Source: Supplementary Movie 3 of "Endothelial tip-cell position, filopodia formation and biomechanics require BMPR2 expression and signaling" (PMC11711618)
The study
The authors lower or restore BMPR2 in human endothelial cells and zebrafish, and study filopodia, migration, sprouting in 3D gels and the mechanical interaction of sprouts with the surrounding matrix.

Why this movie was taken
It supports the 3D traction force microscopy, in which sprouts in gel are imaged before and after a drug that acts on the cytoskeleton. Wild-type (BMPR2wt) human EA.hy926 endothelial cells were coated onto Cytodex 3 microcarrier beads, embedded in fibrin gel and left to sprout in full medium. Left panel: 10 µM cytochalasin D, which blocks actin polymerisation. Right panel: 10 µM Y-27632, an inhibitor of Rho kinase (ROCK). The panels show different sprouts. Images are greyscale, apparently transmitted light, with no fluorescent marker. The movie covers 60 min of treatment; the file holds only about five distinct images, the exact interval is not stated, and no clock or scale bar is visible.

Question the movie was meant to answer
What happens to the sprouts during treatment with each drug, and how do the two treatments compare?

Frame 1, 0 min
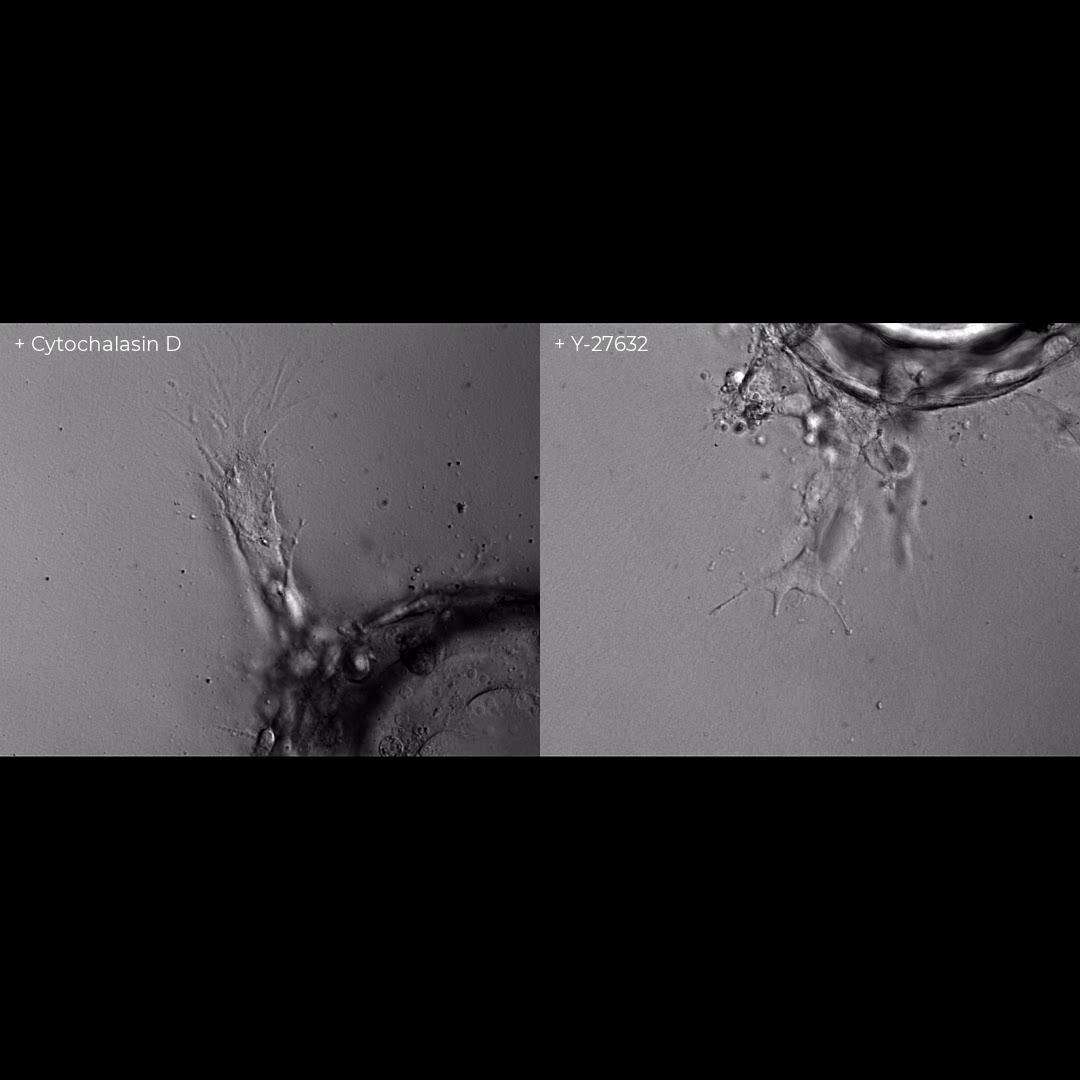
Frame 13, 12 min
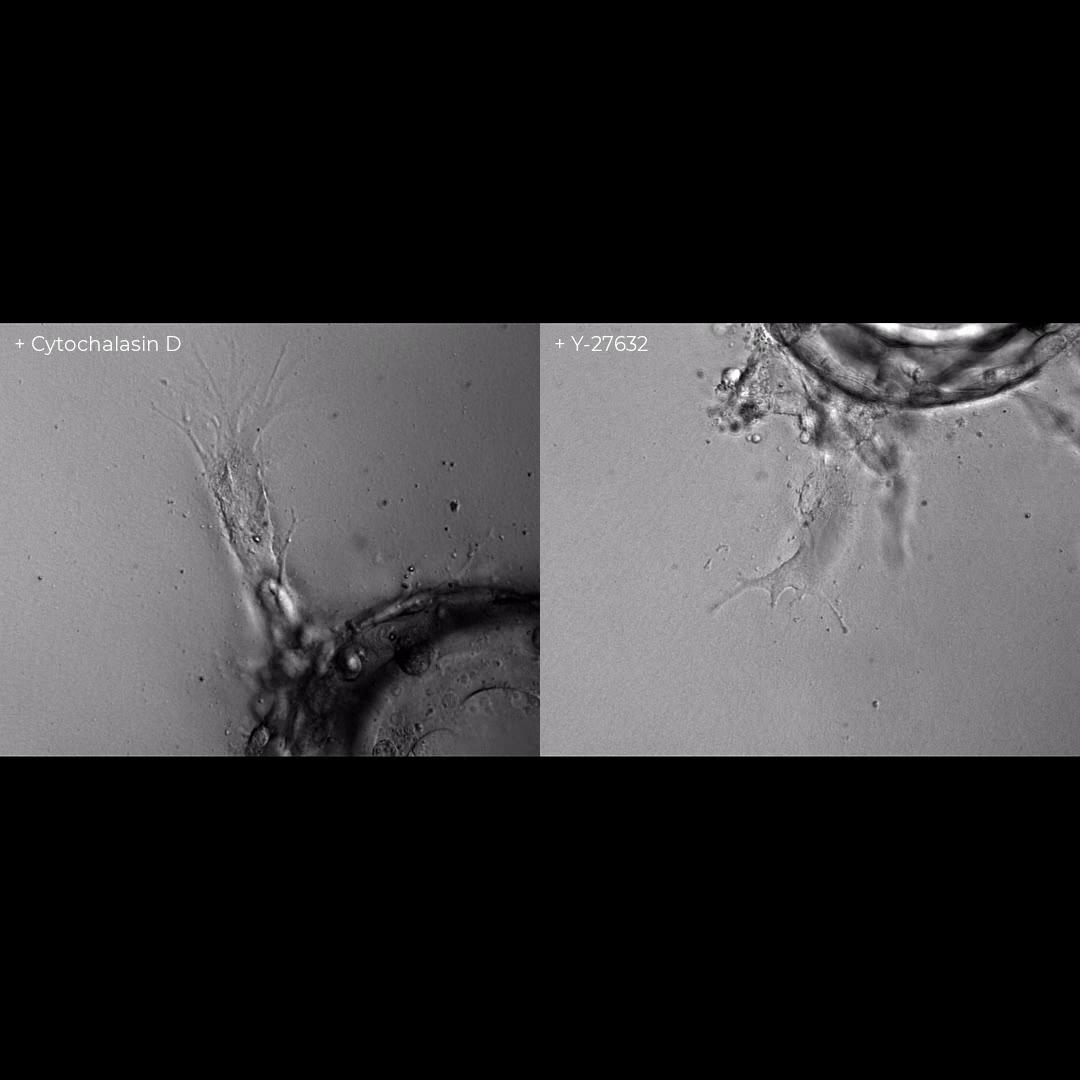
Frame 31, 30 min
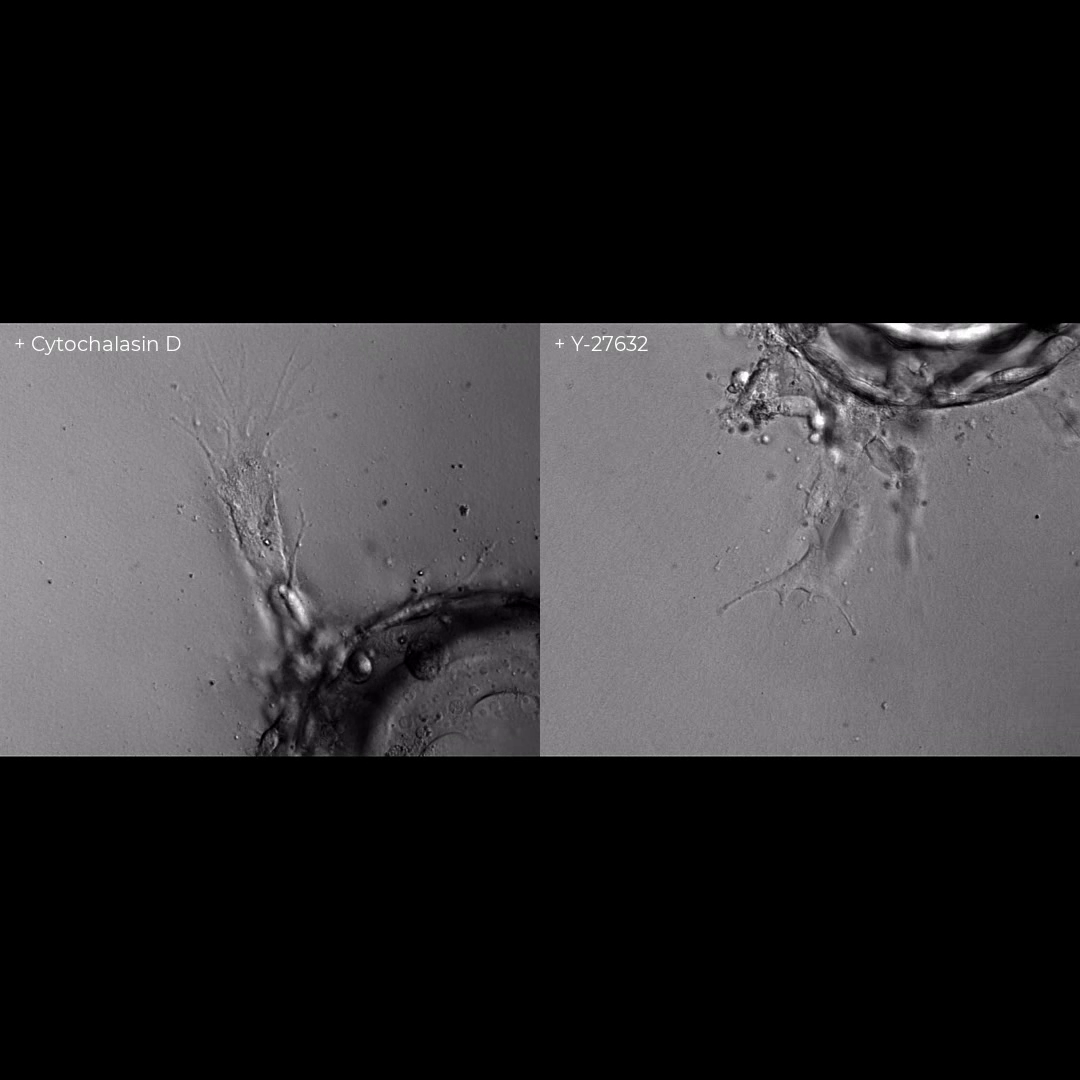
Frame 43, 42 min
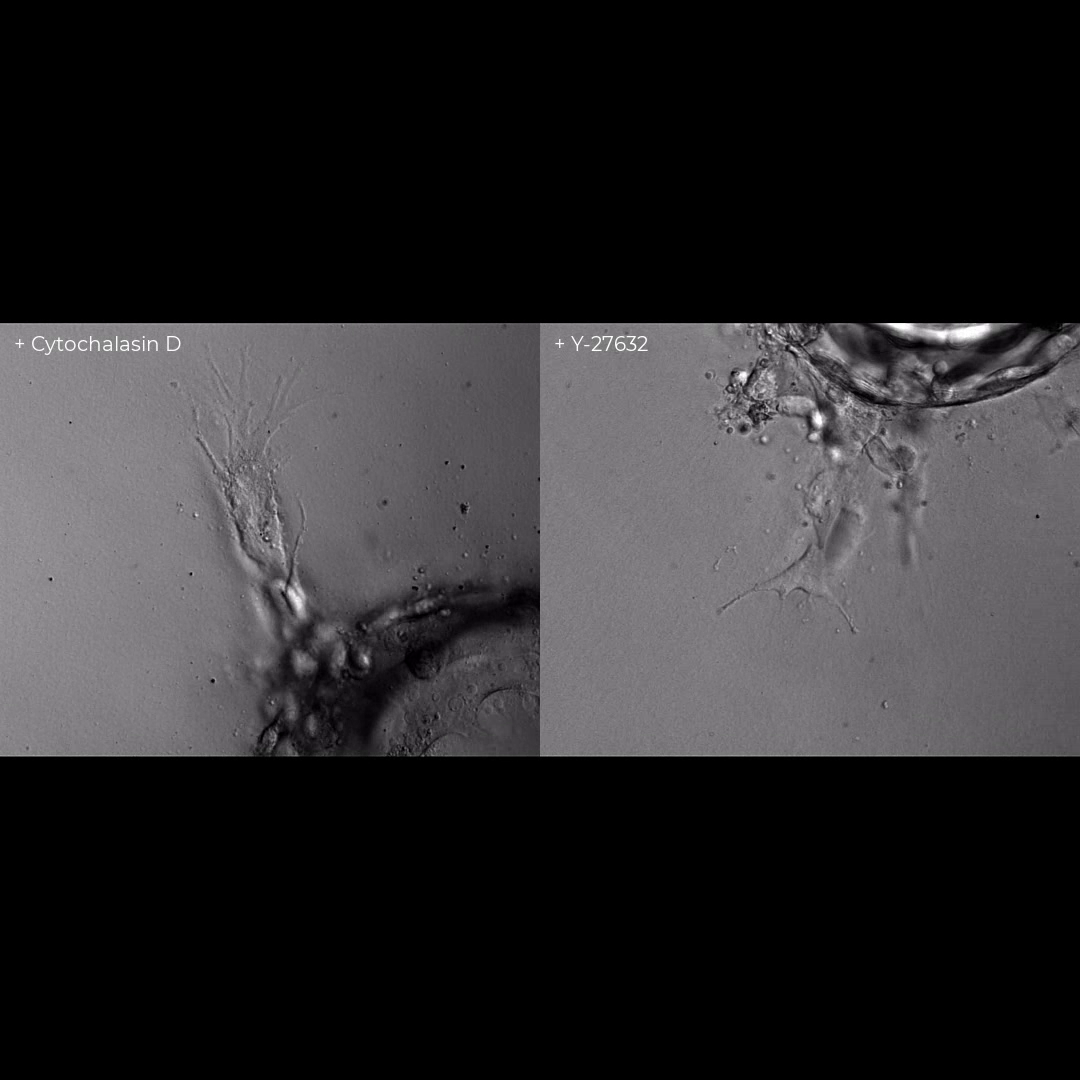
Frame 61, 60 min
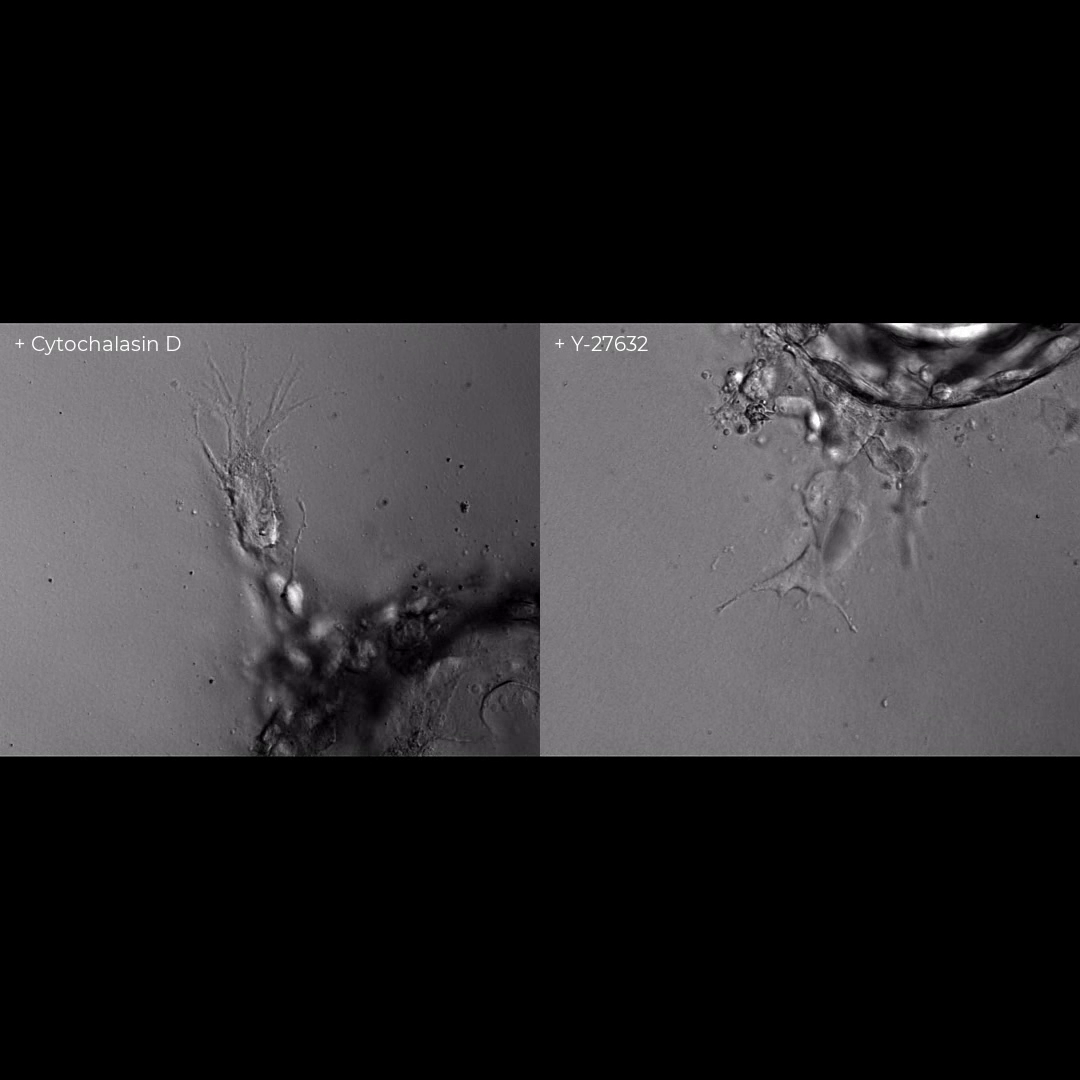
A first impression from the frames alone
The leading cell compacts forward: its rear lets go toward the bead while its front and fan stay in place. Seen: the cell's rear margin curves inward at 42 min. At 60 min it is a blunt, bright edge joined to the stalk only by fine strands, while the fan base and most fan tips keep about the same positions. The cell therefore shortens from the rear toward its tip, instead of being pulled back to the bead. Established: cytochalasin caps barbed ends and breaks up the network, and myosin can still gather actin fragments. Inference: the front attachments to fibrin outlast the rear cell-cell or cell-matrix attachments, so the cell-cell link may be the weaker mechanical element. For traction microscopy, the drug could then leave a residual pull at the tip, or create a new inward pull, in the state used as force-free.

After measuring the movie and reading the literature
Drugged sprout's lead cell shortens from its rear
In the one vessel sprout filmed under cytochalasin D, the leading cell's rear moved toward its own tip while its body front stayed put, as stalk cells rounded up and some nearby gel sprang outward; what drove this was not tested.

What is missing comes first: one cytochalasin sprout, no vehicle control, no markers, no z-stack and no myosin test. Cause, mechanism and frequency are untested.

The shape change itself is there. In the first four distinct images the leading cell tapers into the stalk. In the last two its rear is a blunt, sharp rim about 25-30 px nearer the tip on the right side by eye, with faint strands behind. A granule near the rear moves 6-8 px tipward. The body front and one filopodium base stay within about 2 px. The fan is not wholly static: the leftmost filopodium turns earlier, and one spot in the fan moves about 5 px. The file holds six images, not five, which puts the event between about 36 and 48 min if they are evenly spaced. Steady contrast of two debris particles argues against a focus change; an automatic texture box behind the rear did not register the change.

The leading cell is not alone. Stalk cells round up and bead-surface cells turn lumpy in the same interval. Gel debris offers a limited mechanical readout. In the step, 5 of 7 particles at the bead rim move outward by more than 1 px, and 3 of 5 beside the rear, two of these added after a mask had dropped them. None of those 12 moves inward by more than 1 px, and front particles barely move. Against a clean account, 2 of the 7 were already moving before, and the two particles at the base disagree. The pattern favours loss of tension over a strong new inward pull but cannot exclude a local one. A rear that yields before the front is an inference; failure of cell-cell rather than cell-matrix attachment is a guess.

In the one Y-27632 sprout the leading cell keeps its length: neck-to-tip distances vary by at most about 3%. One sprout each cannot establish a drug difference.

The paper says both drugs give relaxation and sprout collapse with similar kinetics. Its traction data use Y-27632 as the relaxed state, so a residual cytochalasin pull would not affect them. Figs. 2 and 3 and Supp. Figs. 20 and 21 show no cytochalasin sprout. The nearest study opened, PMC6946139, already shows sprout protrusions retracting and collagen relaxing under cytochalasin D. Rear-first shortening against a fixed front, in one fibrin sprout, is the small remainder.

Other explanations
1) Myosin gathers fragmented actin and drags the rear forward, leaving or creating a pull at the tip (about 25% as main cause). For: one-interval step, brighter compact rear. Against: rear-left gel moves outward or not at all (none of 5 inward); front gel 0 of 2 above 1 px, and three further tracked particles near the front moved at most about 1 px. Too few particles to exclude a local pull; blebbistatin test not available.
2) Rear only left the focal plane (about 5%). For: stalk cells look blurred late. Against: two debris contrasts steady, sharp new rim, displaced granule. No z-stack.
3) Gel or bead recoil carries the rear passively (less than 5% as full cause). Gel moves about 1-4 px against 25-30 px at the right margin; it may contribute.
4) Cell-cell link is the weaker element (about 30%, as an added claim). For: gap with strands. Against: stalk cells shrink too; cell-matrix release looks the same without markers.
5) Injury or light damage rather than drug (about 10%): no vehicle control.

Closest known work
PMC6946139 (passages read), the nearest: cytochalasin D relaxes endothelial sprouts in collagen; protrusion retraction is plotted with gradual loss of matrix displacement, onset delayed by diffusion. Same: drug, sprouts, delayed retraction with gel relaxation. Left as new: in fibrin, one leading cell shortens from its rear against a fixed body front; order of release is not described in the passages read.
PMC4763258 (passages read): tip and stalk cells pull, push and release collagen; no cytochalasin passage returned.
PMC11711618 (source, read in part).
PMC6863396 and PMC12386929 (search entries only; not opened): ROCK-dependent rear retraction in 3D; adhesion loss under actin and myosin drugs. The method paper cited as ref 41 was not found.

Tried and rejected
Phase correlation for registration (pulled by camera dust and the sprout). Texture profiles and a texture box behind the rear did not mark the rear; the box did not lose texture (8.3, 10.7, 8.1 in img4-6). Bead-interior correlation inconsistent. Distal fan tips untrackable. Carrier-bead scale (fitted radius 201 px) too uncertain for µm. First statement that gel was still before the step was withdrawn for the bead rim after counting. In the Y-27632 panel, gel left of the sprout drifts left by up to about 6 px from img3 to img6 while gel on the right stays near 0: suggestive of recoil, not analysed further.

